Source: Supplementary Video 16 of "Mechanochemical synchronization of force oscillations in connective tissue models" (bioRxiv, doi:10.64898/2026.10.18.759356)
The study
The authors embed spheroids of fibroblasts in 3D collagen gels, measure how the cells deform the surrounding matrix over hours, and test how mechanical and chemical signals affect this force generation.

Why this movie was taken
It is part of a set on spheroids of different sizes. It shows one spheroid made from 32000 human breast cancer-associated fibroblasts in a collagen gel; no drug is mentioned. Single panel, brightfield, with the spheroid as the dark body. Matrix displacement between consecutive images is measured by particle image velocimetry and overlaid as colour and arrows: red is inward-directed (towards the spheroid), blue is outward-directed. The colour bar runs from -1 to 1 µm/min. Colour reports matrix movement between images, not total force or any fluorescent marker. The printed clock runs from 00:00 to 09:58, read here as hours:minutes; the frame count suggests one new image about every 2 min (not stated for this movie). Scale bar 500 µm.

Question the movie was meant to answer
How does the matrix around the spheroid move over time, and how does that movement compare between different sides of the spheroid?

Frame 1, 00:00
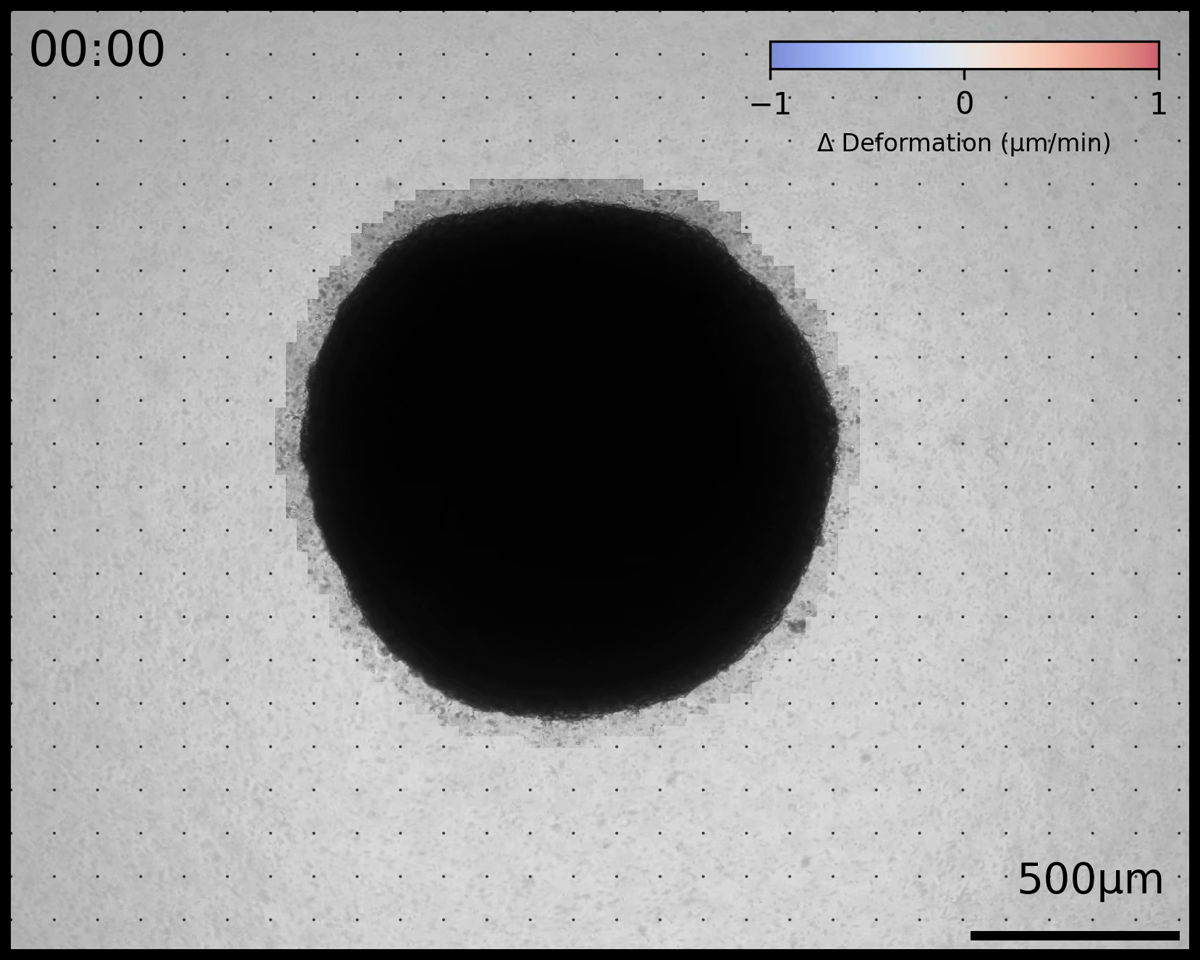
Tens of thousands of cancer-associated fibroblasts are packed into a compact aggregate about 1.2 mm across, so thick with cells that it blocks the transmitted light. The count is uncertain: this movie is described as 32,000 cells, but the study's side-by-side movie of sizes shows the same recording labelled 64,000. Around it lies a collagen network that serves as both anchorage and force gauge. In other collagen-gel work, fibroblasts grip fibres through integrins, and actomyosin contraction pulls those fibres toward the cell. Around tumour-cell spheroids, collagen stiffened by strain carries the pull over long distances (PMC7192581). Only cells at the rim can hold the gel directly, while interior cells probably contribute by pulling on their neighbours. The experiment asks how fast this collective traction draws matrix inward, how far it reaches, and whether every flank pulls equally.

At 00:00 the spheroid is rounded, with slightly flattened stretches, and its margin is fairly smooth. No long protrusions or invading strands are resolved, so the cells have not visibly spread into the collagen, although fine processes could be missed at this magnification. The matrix map is neutral and its arrows are mere dots. That does not show that the cells are relaxed: the first image has no predecessor to be compared with, so it is a reference, and any earlier tension in the gel goes unmeasured.

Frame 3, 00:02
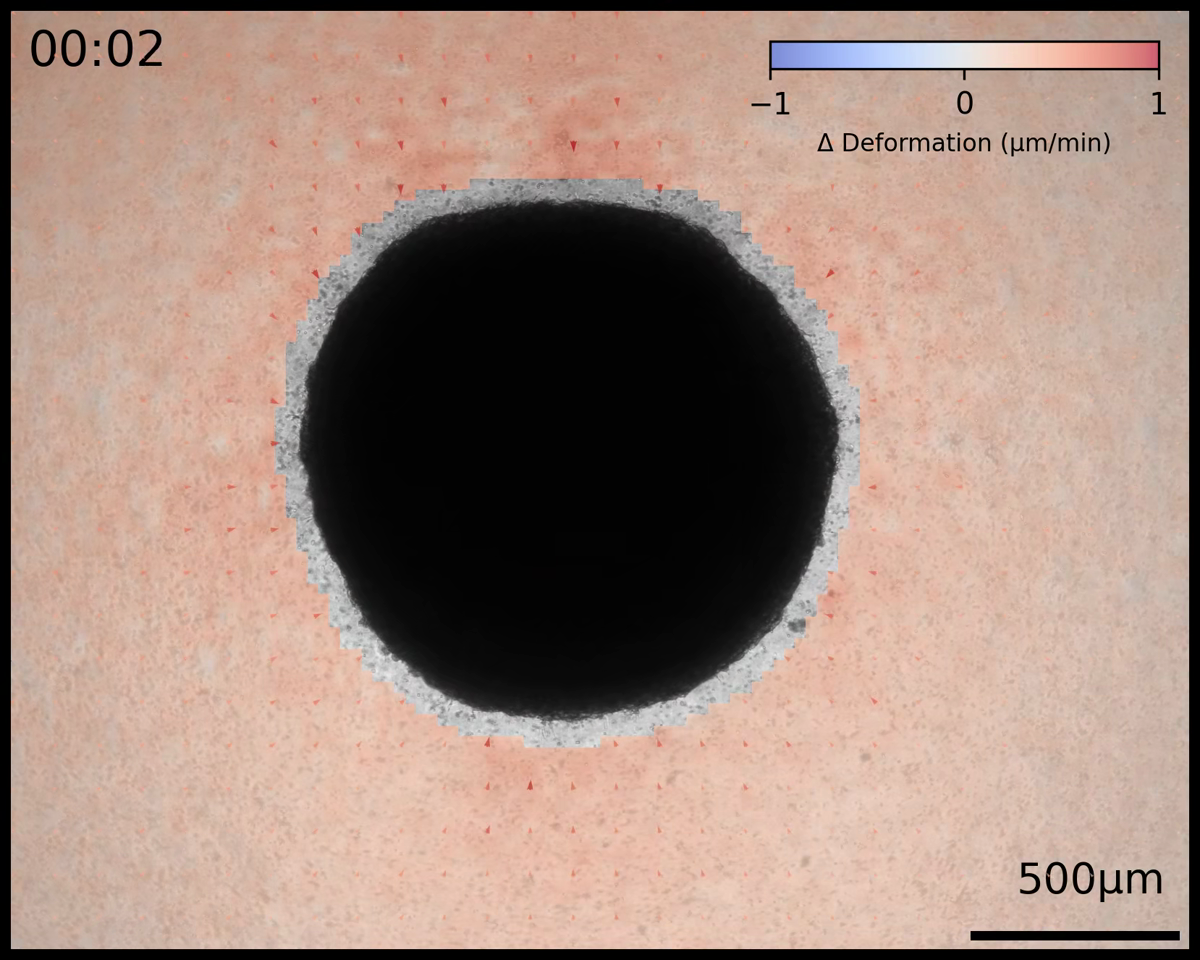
The fibroblasts are already drawing collagen toward the spheroid from every flank. Inward matrix movement appears in the first measured interval, so the cells were probably attached and contracting before imaging began. Fresh protrusion and spreading need not come first: rim cells can shorten fibres they already hold through actomyosin, while the connected network passes the pull outward.

By 00:02 most of the visible gel moves inward at a few tenths of a µm/min. Movement is stronger near the spheroid, especially beyond its upper, flattened flank, and weaker toward the far lateral edges. At 00:01 the right side was patchier, with small outward spots far out that have mostly gone, so this side-to-side difference is not yet a reliable biological asymmetry. Convergence from opposite sides argues against simple stage drift, although early gel settling or warming could contribute. The spheroid outline has not visibly changed, as expected for such small displacements.

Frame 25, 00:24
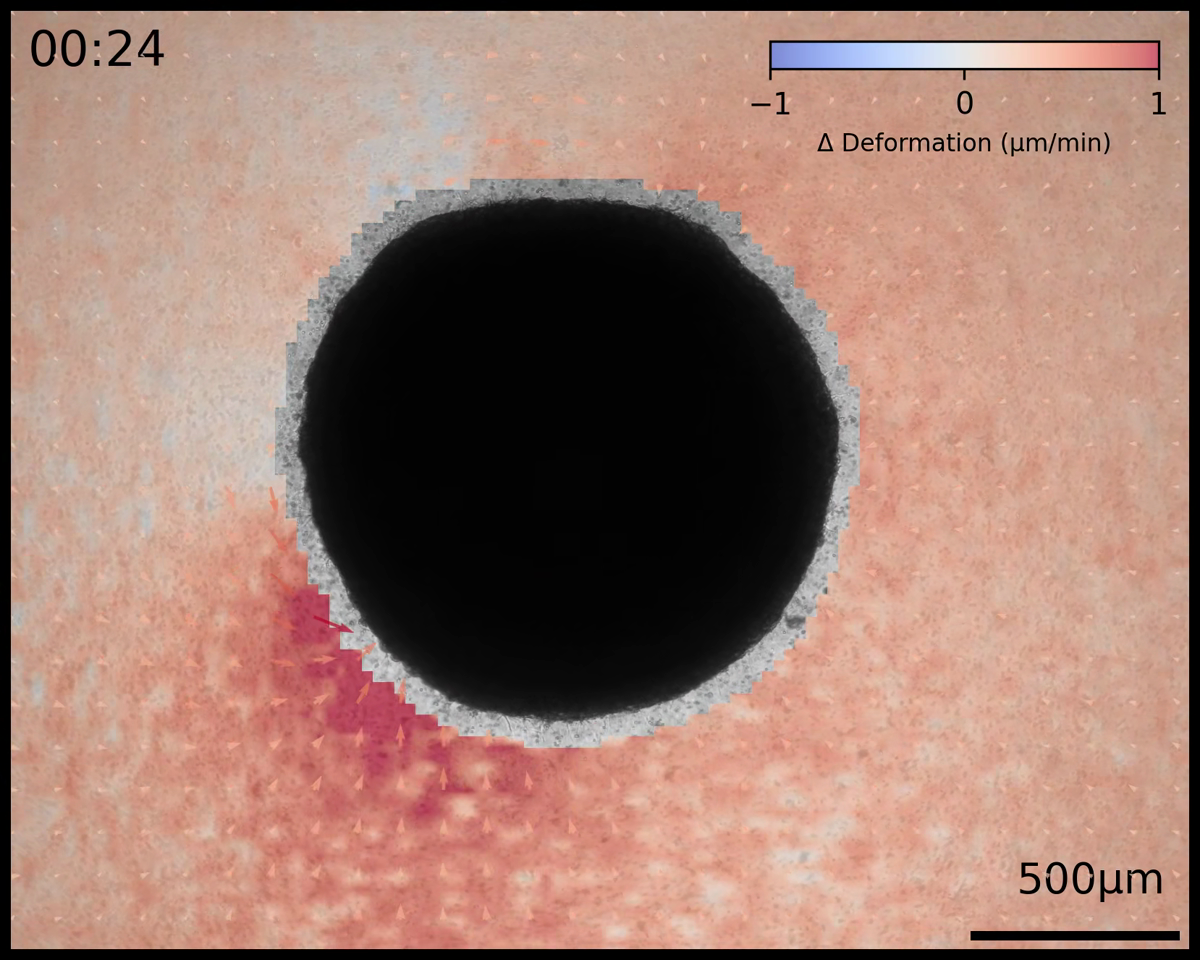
A contraction of the rim has begun at one place and is now spreading, so the gel moves very unevenly. Until about 00:20 most matrix crept inward at 0.3-0.6 µm/min, with no lasting strong side. At 00:21 collagen beside the upper-left rim suddenly moved inward at about 1 µm/min. At 00:22 this fast inflow split, one part beside the left rim and a weaker part at the upper pole. By 00:24 the stronger part lies beside the lower-left rim, at about 1 µm/min, while gel at the upper left, where the surge started, is nearly still with faint outward patches.

Each patch of gel is thus pulled hard for a minute or two and then let go. That order fits rim cells that contract briefly, relax, and set off their neighbours. Fibres slipping in turn could unload the gel behind the front, but would less easily produce the fast inward pull ahead of it. No marker here reports which cells contract. The spheroid outline shows no clear change.

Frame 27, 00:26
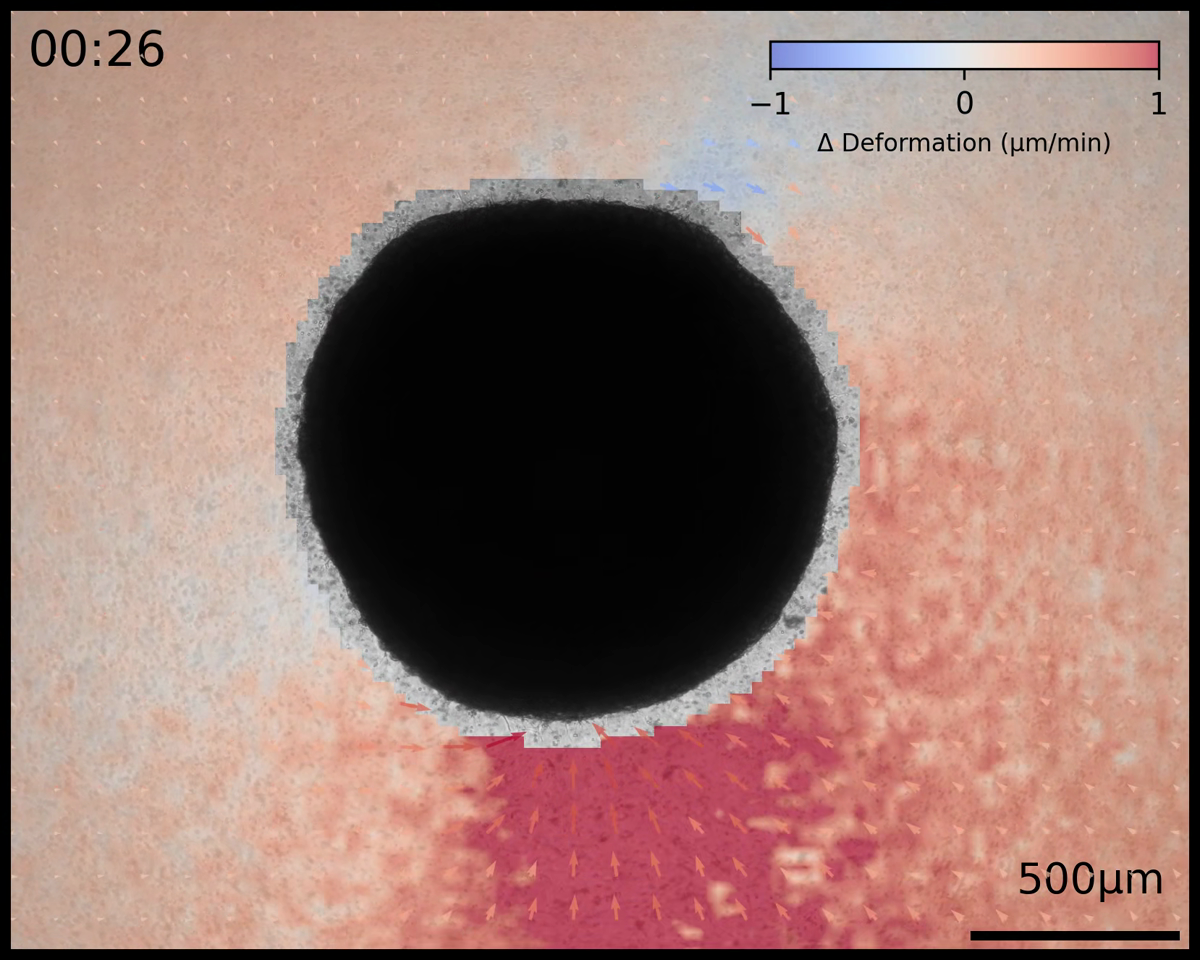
The spheroid is not simply pulling harder from one fixed group of rim cells, because the surge is travelling around its perimeter. The zone of fastest inward collagen flow passed from the lower-left rim at 00:24 to the lower pole at 00:25 and by 00:26 extends toward the lower-right flank, at or above 1 µm/min out to the field edge. Behind it, the left flank has dropped to near stillness, and collagen at the trailing border slides along the rim toward the fast zone, as expected if gel is drawn from a relaxed sector toward a contracting one.

The front has covered about a third of the perimeter since 00:21, roughly 0.3 mm per minute, far too fast for migrating fibroblasts. A wave of contraction and relaxation relayed between rim cells is the likeliest reading. In other work, spheroids of primary luminal B breast cancer cells show contractile twitches completed within about 20 min, attributed to a fast signal (PMC7192581). Whether calcium, stretch or another signal carries it is not reported here.

The weaker arm runs the other way: the still or outward patch that follows it has moved from beyond the upper-left flank to the upper right. The spheroid outline remains essentially unchanged.

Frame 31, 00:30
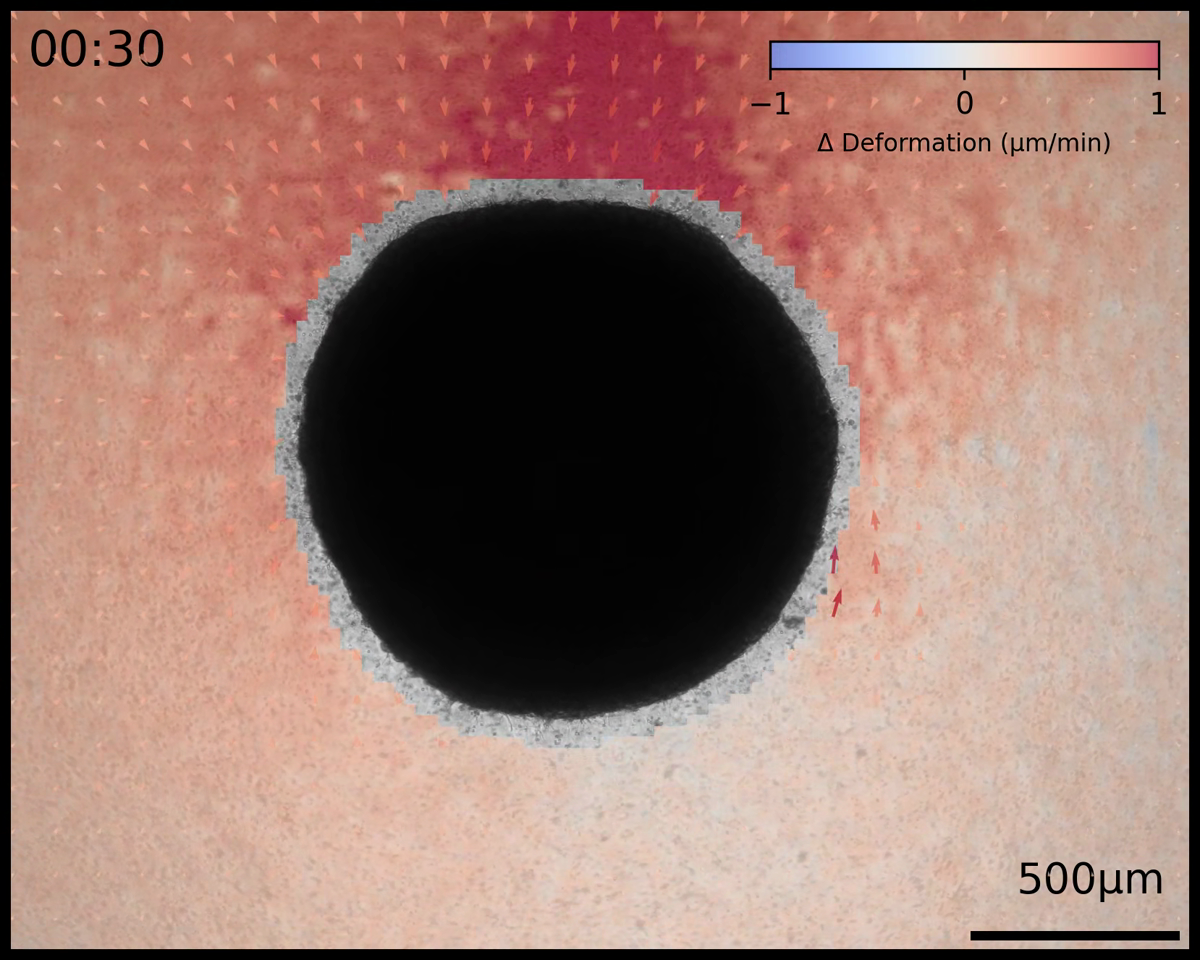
The contraction wave is closing on the right flank while the region where it began takes up the pull again. The strong arm shrinks onto the lower-right rim by 00:27 and fades along the right flank; behind it the lower gel goes nearly still, with faint outward patches at 00:28-00:29. The weaker arm has crossed the upper right. A narrow band of collagen slides along the rim behind the strong arm, passing from the lower pole to the right flank in about four minutes.

From 00:28-00:29 inflow rebuilds beyond the upper pole and reaches about 1 µm/min out to the field edge by 00:30. It lies near the upper left, where the wave started and relaxed first, so it looks like recovery in the order of passage rather than an unrelated event.

A torn gel should stay unloaded, whereas these sectors are pulled again within minutes, so relaxation and re-contraction of rim cells fits better than tearing. Fibre slip may still add to the outward patches. Arrows converging from both upper flanks argue against drift alone.

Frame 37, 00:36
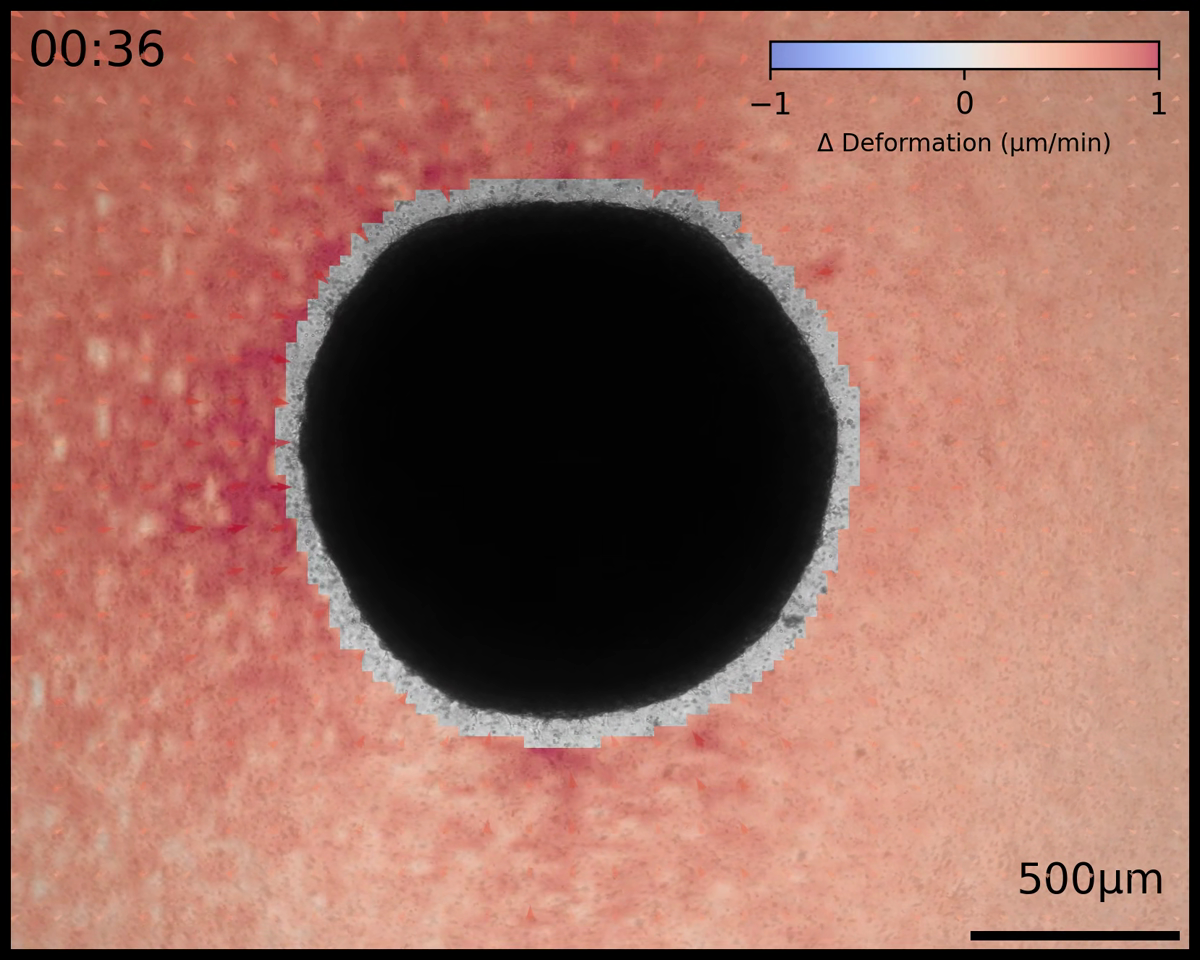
The fibroblasts have gone from a travelling contraction to pulling on the gel from all sides, with the left half still moving faster. The upper surge persists until about 00:32, while collagen beyond the right flank, the last to be reached by the wave, is almost still. Fast flow then extends down the upper-left rim and by 00:35-00:36 centres on the left flank, near 1 µm/min beside the rim and slower farther out, as expected if traction originates at the spheroid.

The right and lower flanks regain inward movement from 00:33, and the sliding band at the right rim is gone by 00:31. Recovery therefore comes first where the wave passed first and last where it closed, and it exceeds the inflow that preceded the wave, as if cells pull strongly again after a brief relaxation.

Slight gel drift toward the right could exaggerate the left-right difference, but cannot explain inflow on both sides. The spheroid outline is unchanged.

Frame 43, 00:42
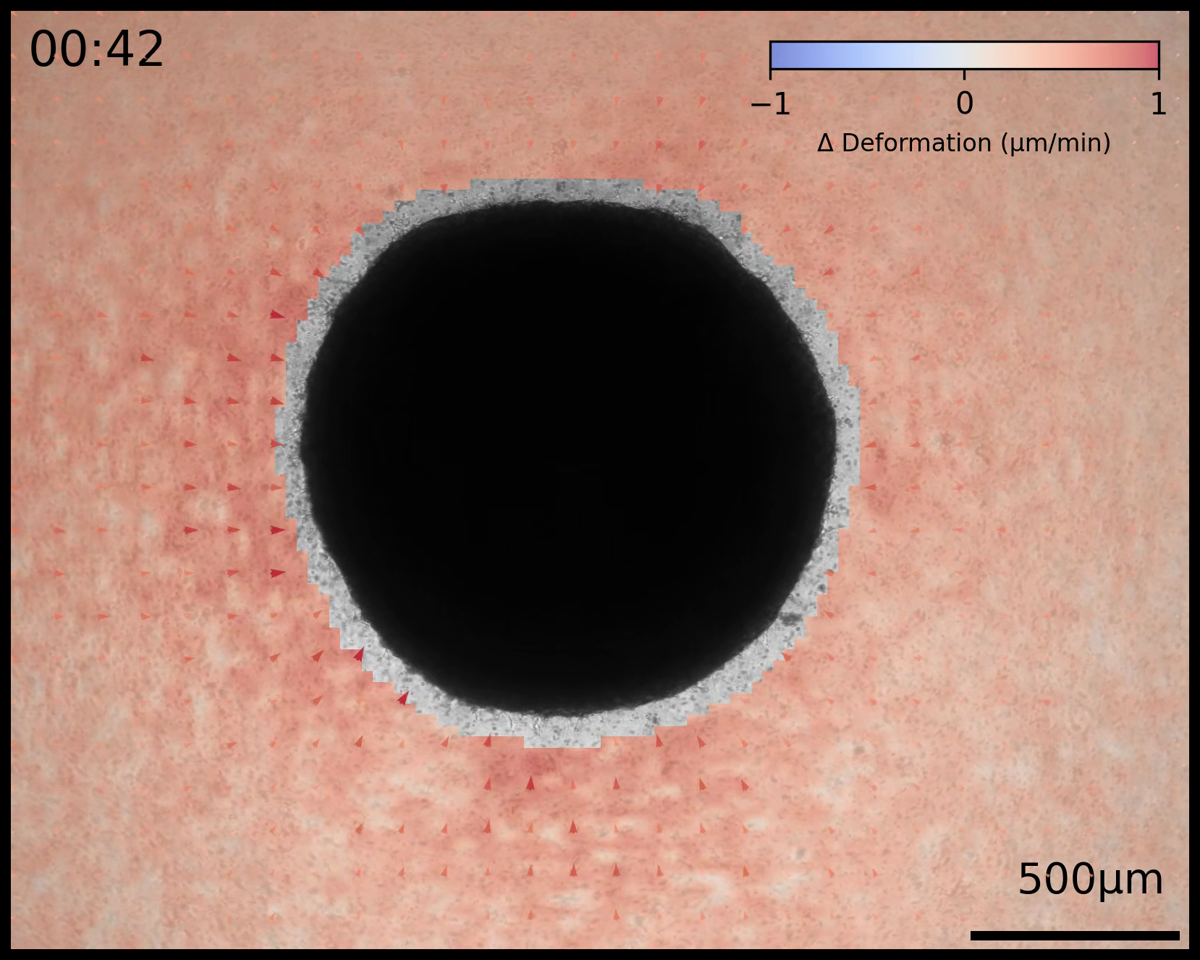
The fibroblasts are settling into a steadier, more evenly shared pull on the collagen. The left-flank surge fades from 00:37 to 00:39, and by 00:42 matrix converges from all around the spheroid, mostly at a few tenths of a µm/min. It moves faster beside the left, lower-left and lower rims and more slowly farther out. That decay with distance fits a connected network drawn in by contractile rim cells, its pull spreading over more gel and probably lost partly to fibre rearrangement.

The remaining left-right difference is not a fixed trait of the cells: at 00:41 the upper and right flanks move faster while the left slows, and by 00:42 the left and lower flanks lead again. Such trading between opposite sides within a minute probably includes slight gel or stage drift added to ongoing contraction. Nothing recoils outward as the left surge ends, so its slowing need not mean that cells there relaxed or lost grip. The spheroid outline shows no clear change, as expected when the gel moves only a few µm.

